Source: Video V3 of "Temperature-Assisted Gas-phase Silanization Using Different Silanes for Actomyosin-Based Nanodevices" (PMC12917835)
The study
The authors coat glass and a UV-curable polymer with different silanes from the vapor phase in a vacuum oven, then test each surface in in vitro motility assays, in which surface-adsorbed myosin motor fragments can propel actin filaments using ATP.

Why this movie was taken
It is listed as "FDDTCS on glass" (a long-chain fluorinated silane, perfluoro-dodecyltrichlorosilane). Purified proteins, no cells: rabbit skeletal heavy meromyosin on the flow-cell floor, and rabbit actin filaments labelled with rhodamine-phalloidin (bright lines on grey), in assay solution with 1 mM MgATP at 22 °C. Single-panel epifluorescence view, 100x oil objective. The methods state 5 frames/s over 40 s, but this file has only 40 frames, some repeated, so its frame interval is uncertain. No scale bar or clock is visible.

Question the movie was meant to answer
How do actin filaments behave on this silane-coated surface, and do they all behave alike?

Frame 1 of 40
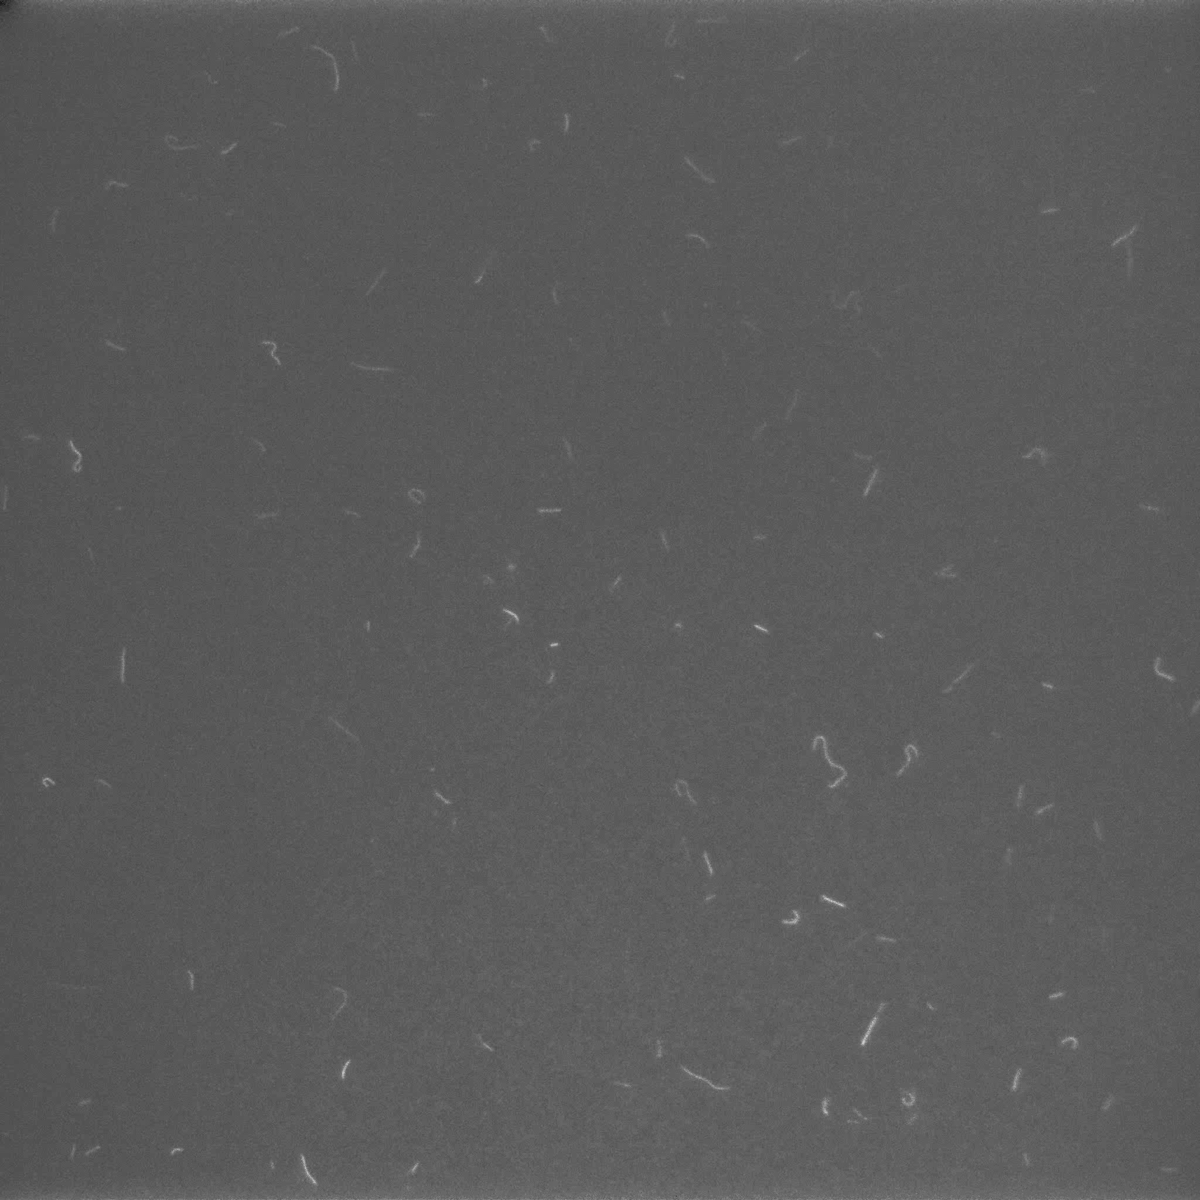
Heavy meromyosin, the two-headed motor fragment of skeletal myosin, coats the fluorosilane-treated glass, and actin filaments lie on top of it. Only the actin is visible, through rhodamine-phalloidin, which also stabilises the filaments against depolymerisation. Each working head binds actin, releases phosphate and ADP as it strokes, then detaches when fresh ATP binds; because the heads are fixed to the floor, the filament slides. At 1 mM MgATP nucleotide should not be scarce, so the test is whether the silane holds heavy meromyosin with its heads active and free to reach actin. Heads adsorbed in a damaged state could instead grip filaments and act as brakes.

Many separate filaments have been captured at or near the surface, mostly short rods, with a few longer ones bent into hooks, loops and an S. Phalloidin-actin is stiff over many micrometres, so such tight bends in short filaments suggest motor forces, perhaps pushing against a held point, rather than thermal bending alone. Some filaments are sharp and bright, whereas others are faint or carry a dim extension. That could mean sliding during the exposure, though focus, loose attachment or frame blending could also produce it. One frame cannot yet separate moving from stalled filaments.

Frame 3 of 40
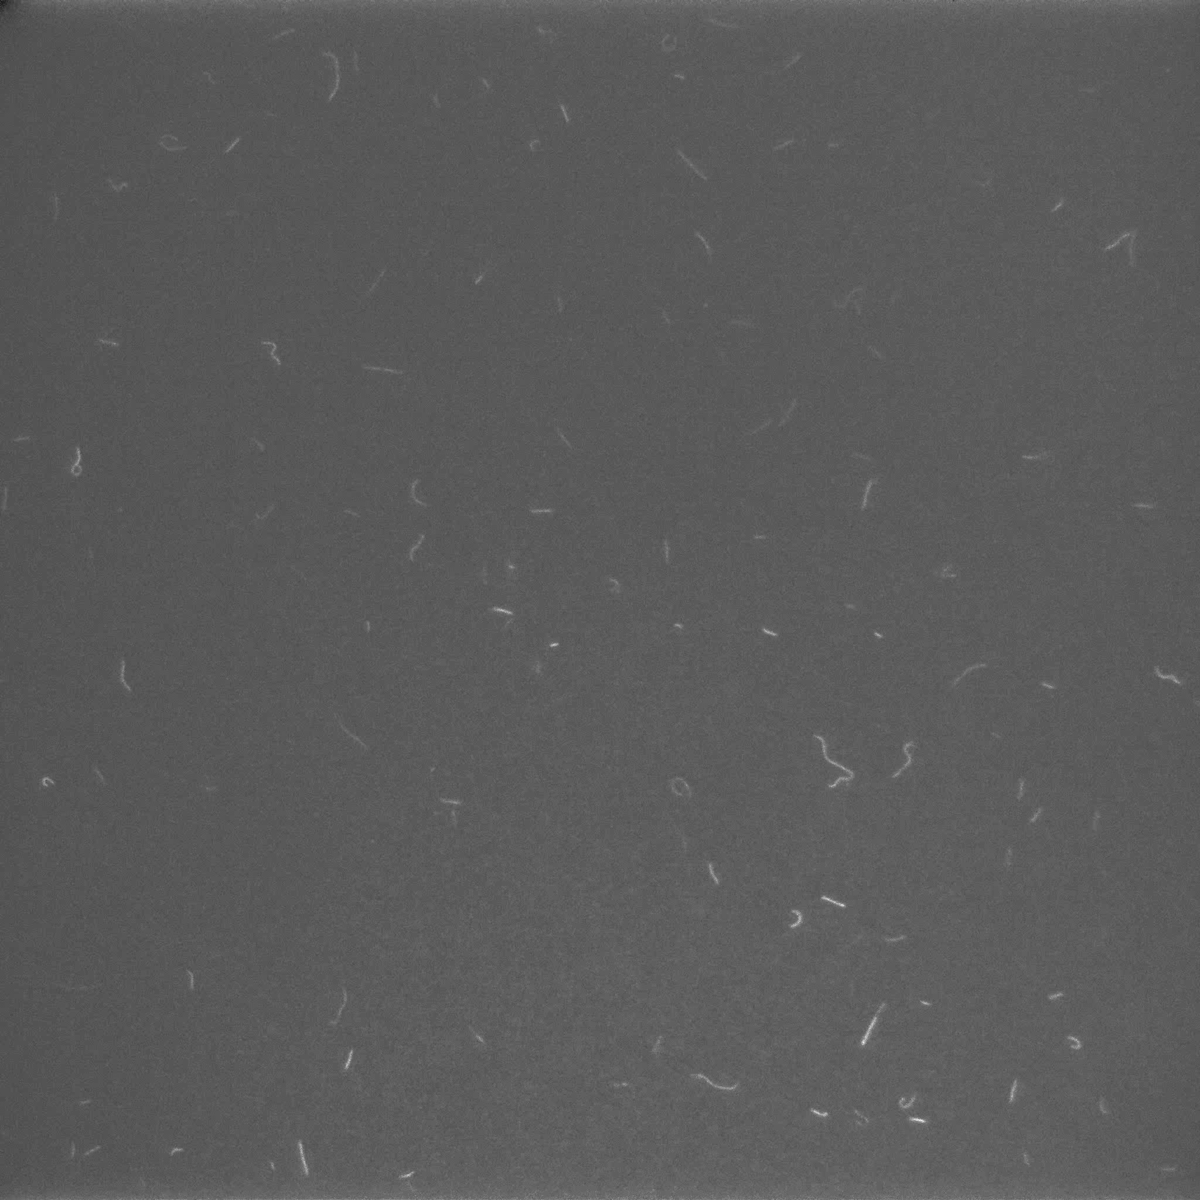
Working heavy meromyosin heads are now sliding many of the actin filaments, so the fluorosilane surface holds at least some motor in an active state. Rods advance along their own axes and curved filaments follow their own bends, in differing directions. Flow or stage drift would carry them together; here each filament's polarity sets its course, since myosin II is known to drive actin pointed end first.

Behaviour is mixed. Several rods, a small hook and an S-shaped filament stay put beside moving neighbours, probably gripped by inactive heads. The longest filament combines both: its upper hook is drawn out straight while its lower end stays in place and the bend between them bulges outward, as expected if motors push against a held leading end. One short hook closes into a ring, whereas another ring opens, so loops are not simply frozen.

A correction: one bright rod keeps its dim extension while stationary, so sliding blur cannot explain that example.

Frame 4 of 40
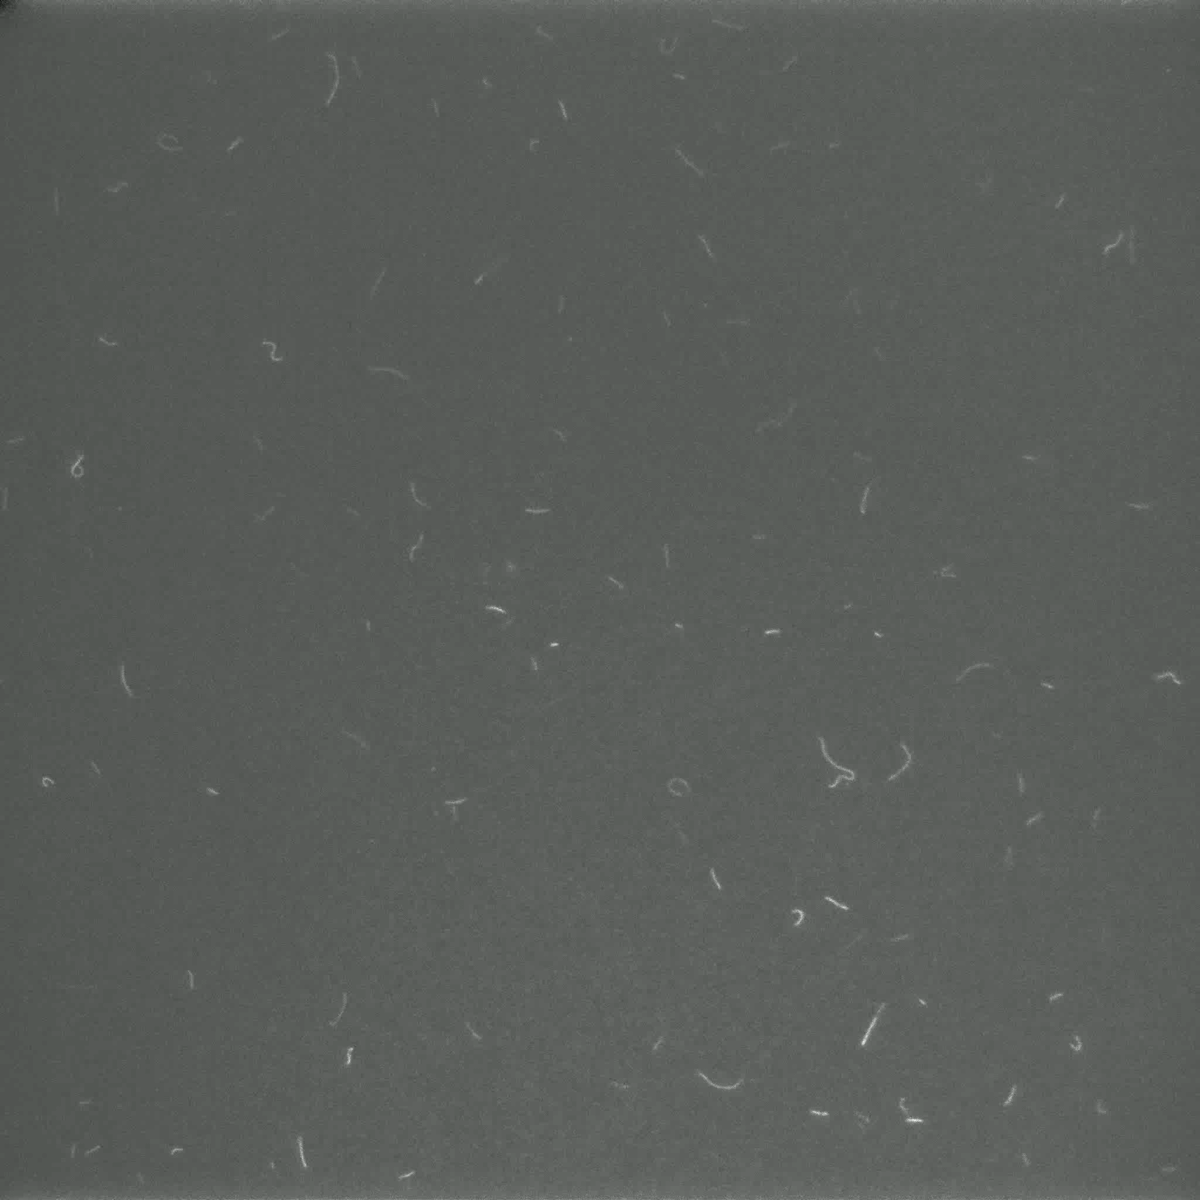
The motors keep feeding filaments toward points that hold them, and the longest filament shows this best. Its trailing upper arm straightens and advances, yet its lower tip stays put and the stretch between crumples into a tighter kink. This strengthens the earlier idea of a held leading end, probably gripped by inactive heads. A looped filament on the far side of the field similarly shortens its straight tail as its loop widens, suggesting its front is circling while the rear is drawn in.

Others remain free. The long filament's neighbour pulls out of its hook as its lower end advances, and several rods glide along their axes. One short rod mainly swivels, perhaps around a single attachment, while the bright rod with the dim extension still does not move.

One short filament appears longer; phalloidin-stabilised actin is unlikely to have grown, so a loose segment probably came into focus.

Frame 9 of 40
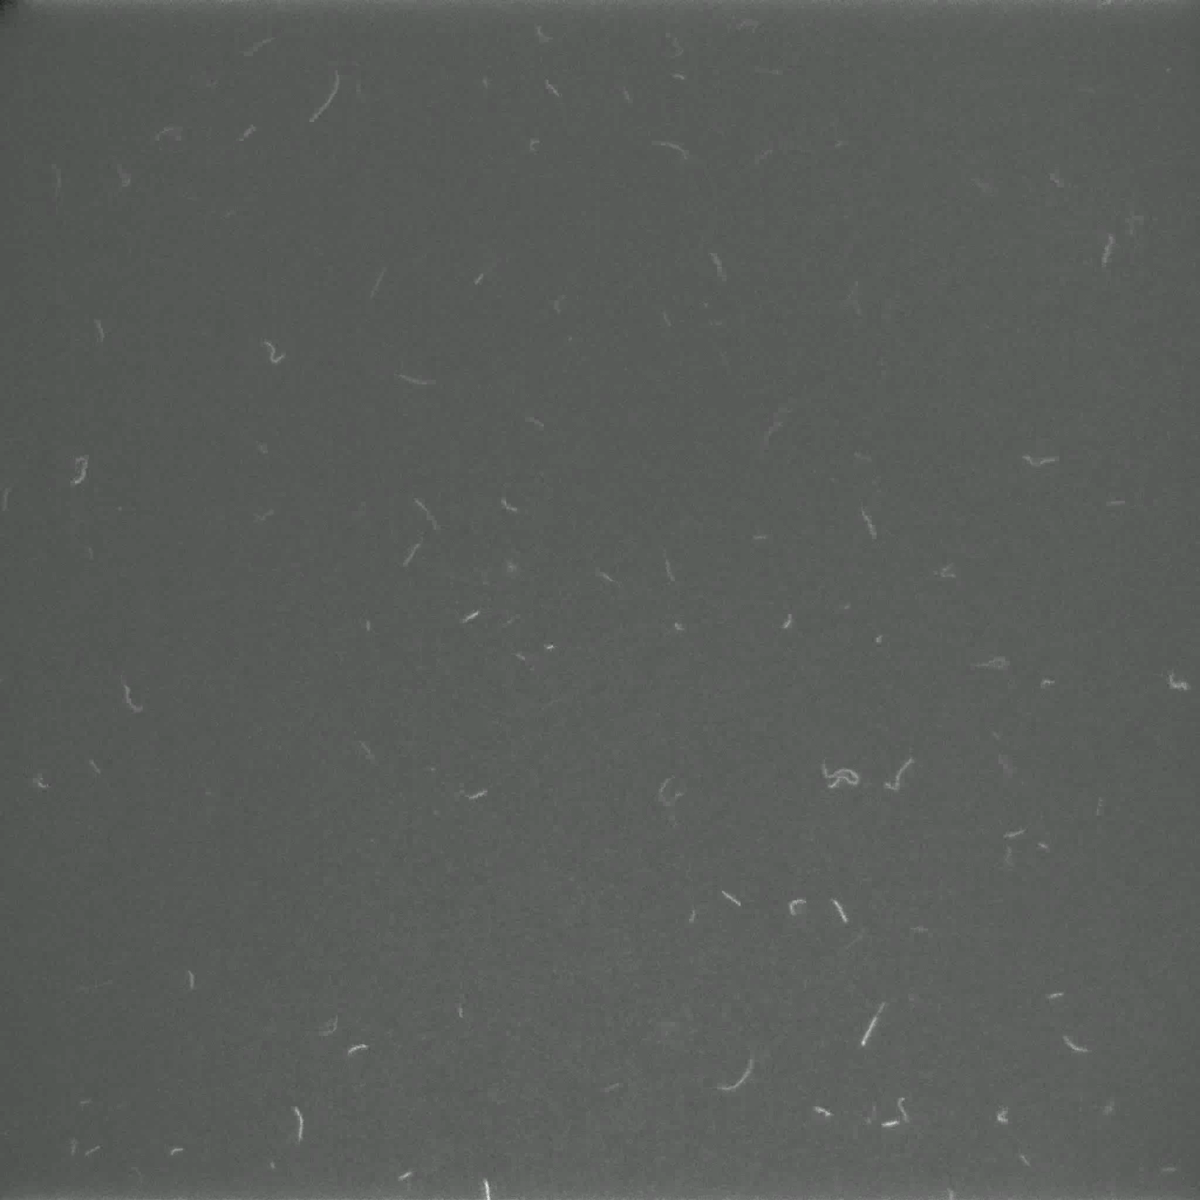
Heavy meromyosin keeps pushing filaments into held points, and more of them are now buckling. The longest filament has drawn in most of its upper arm and folded it into tight, stacked bends while its lower tip stays put, so the rear heads keep working although the front is stopped. Its neighbour first straightened, then curled at its lower, leading end. This revises my earlier reading: it was free only temporarily, and probably ran into an inactive head or a similar pinning point. The looped filament across the field drew its whole tail into a ring, which then collapsed into a bent shape.

Pinning is not general. A curved filament follows its own arc, several rods glide and turn, and a small hook near the lower edge opens into a shallow arc, perhaps after its grip released. The bright rod with the dim extension remains still.

A short filament appears beside a gliding rod, either landing from solution or breaking off; the frames do not settle which.

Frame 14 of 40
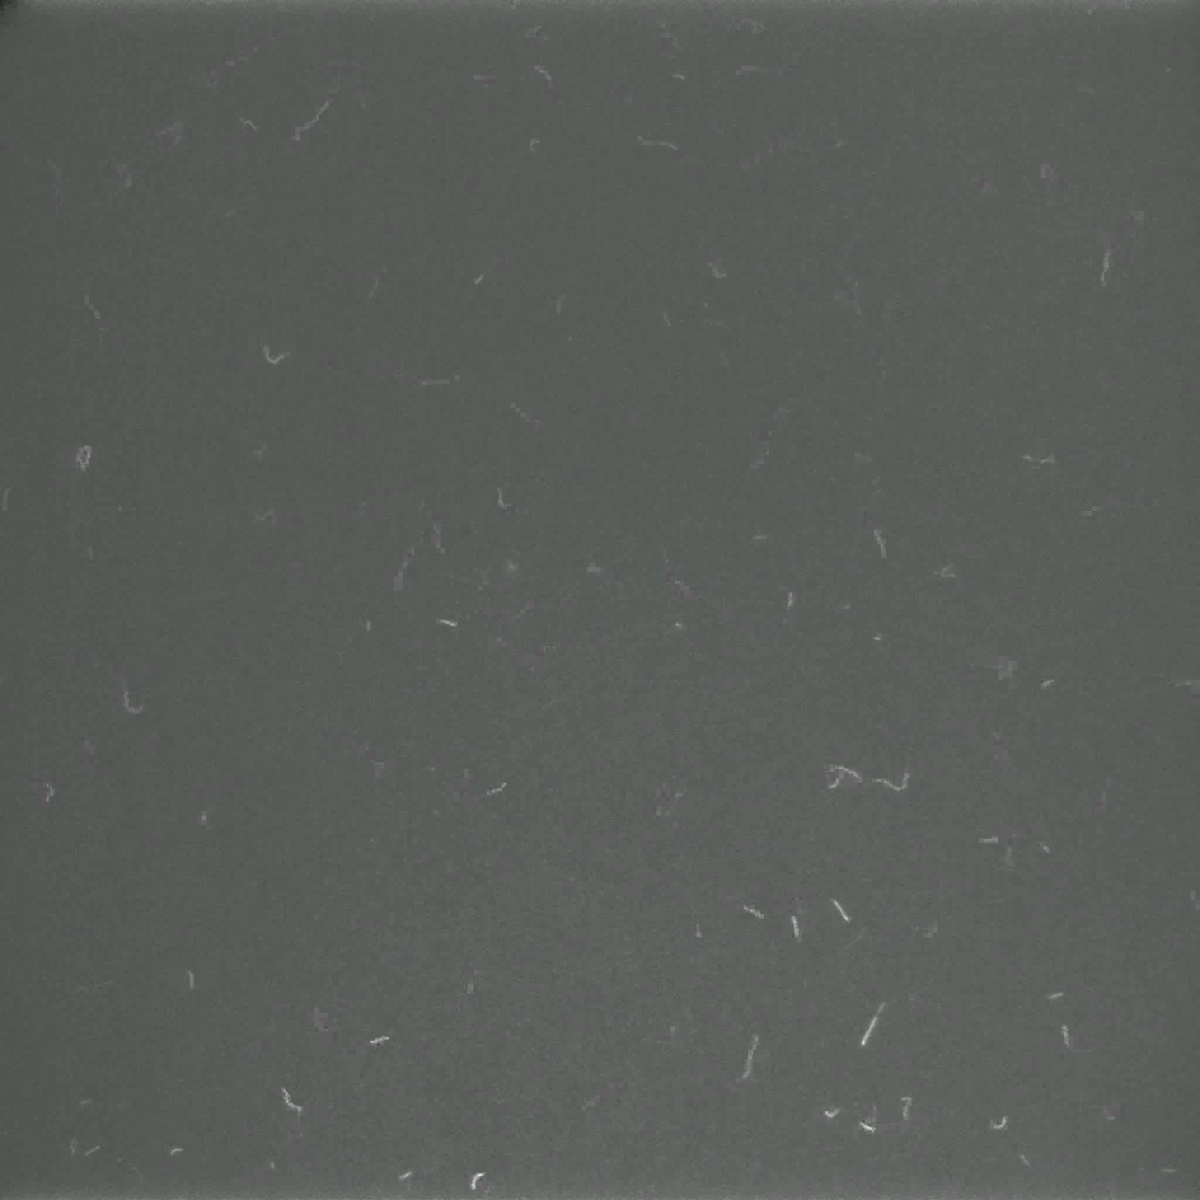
Several pins are now giving way: filaments that had been bent up are straightening and sliding off, so many of the holds on this surface are temporary. A short hook beside a stationary rod opens into an arc, becomes straight within two frames, then creeps along its axis. At the field's edge, a crumpled filament unfolds and slides out of view. The longest filament's neighbour sends its curled lower end toward the longest filament as its upper arm shortens, so that end was only briefly held, or simply turning. A damaged head that eventually lets go, or breaks loose under the pull of working heads, could explain this.

The longest filament loosens its folds into an arch but stays in place, while the collapsed loop across the field closes into a ring again, consistent with its front still being held. The bright rod has not moved.

Other rods glide steadily in different directions. One very short filament vanishes abruptly, probably detaching, since few heads can hold it.

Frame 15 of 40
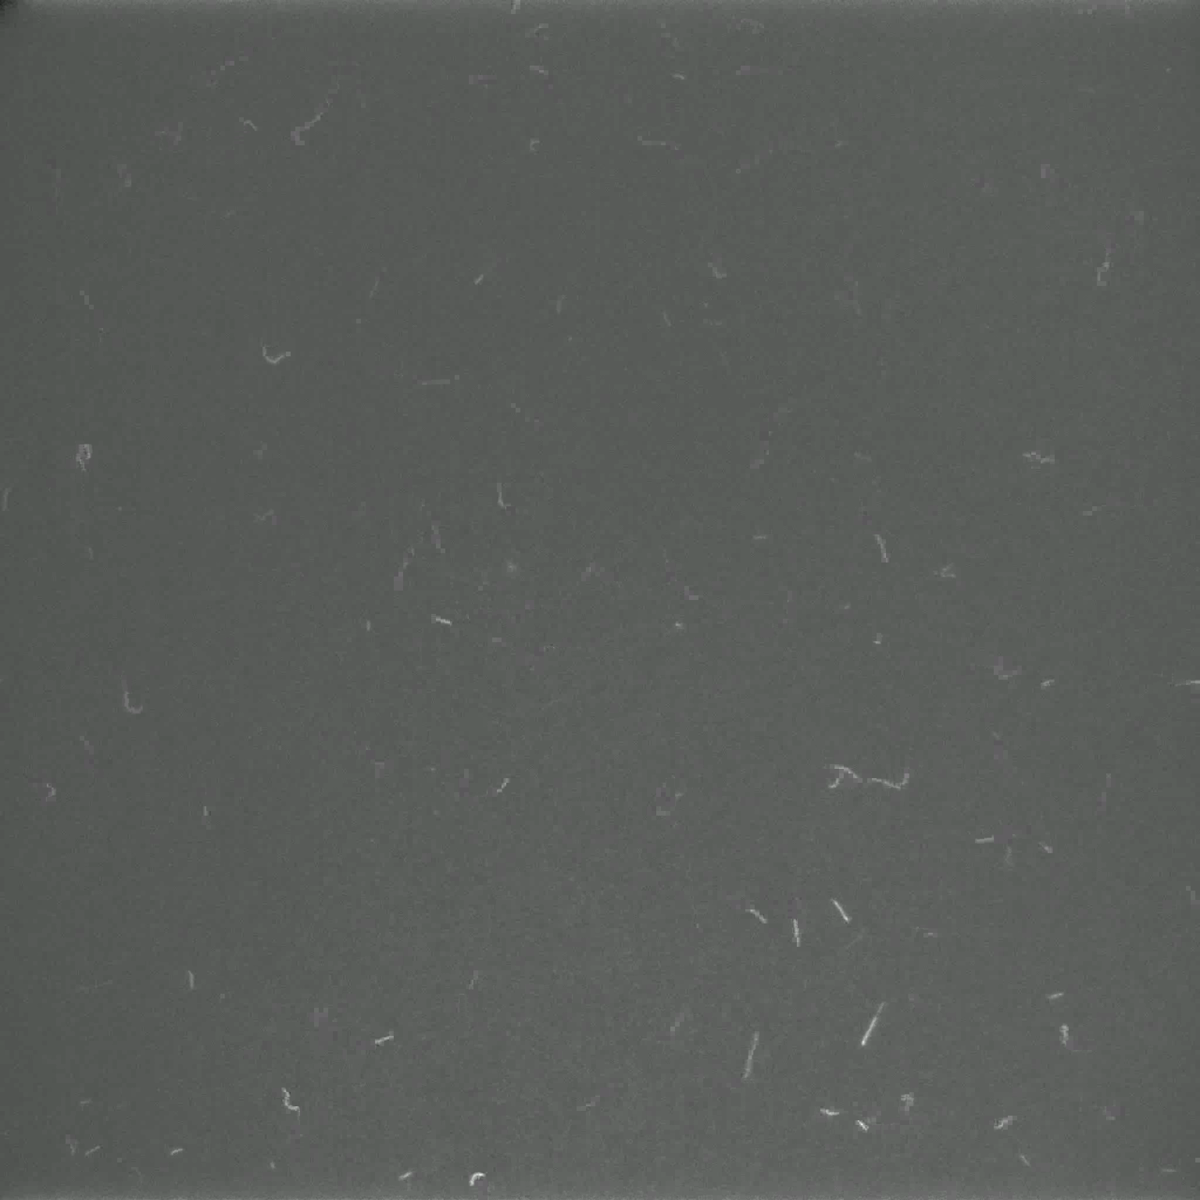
Pinned and free filaments still coexist, and buckling continues on this surface even as some holds let go. In the upper field, a long filament draws its rear arm inward while its lower end curls, which fits heads along the rear pushing toward a front that has been stopped or deflected. Near the lower corner, below the longest filament, a curved filament becomes more kinked without advancing. Across the field, the ring opens at its lower side and one end now projects from it, while the rest stays curled. Motors are therefore still working on this filament, either around a held point or because its front is turning out of a very tight circle.

Other filaments are free. The longest filament's neighbour extends its leading end slightly farther toward the longest filament, whose arch barely changes. Two of the three clustered rods below advance along their axes, but the third stays still. A nearby filament loses most of its lower bend, and the bright rod remains fixed.

A short rod near the middle abruptly fades from view, perhaps by detaching, although loss of focus cannot be excluded.

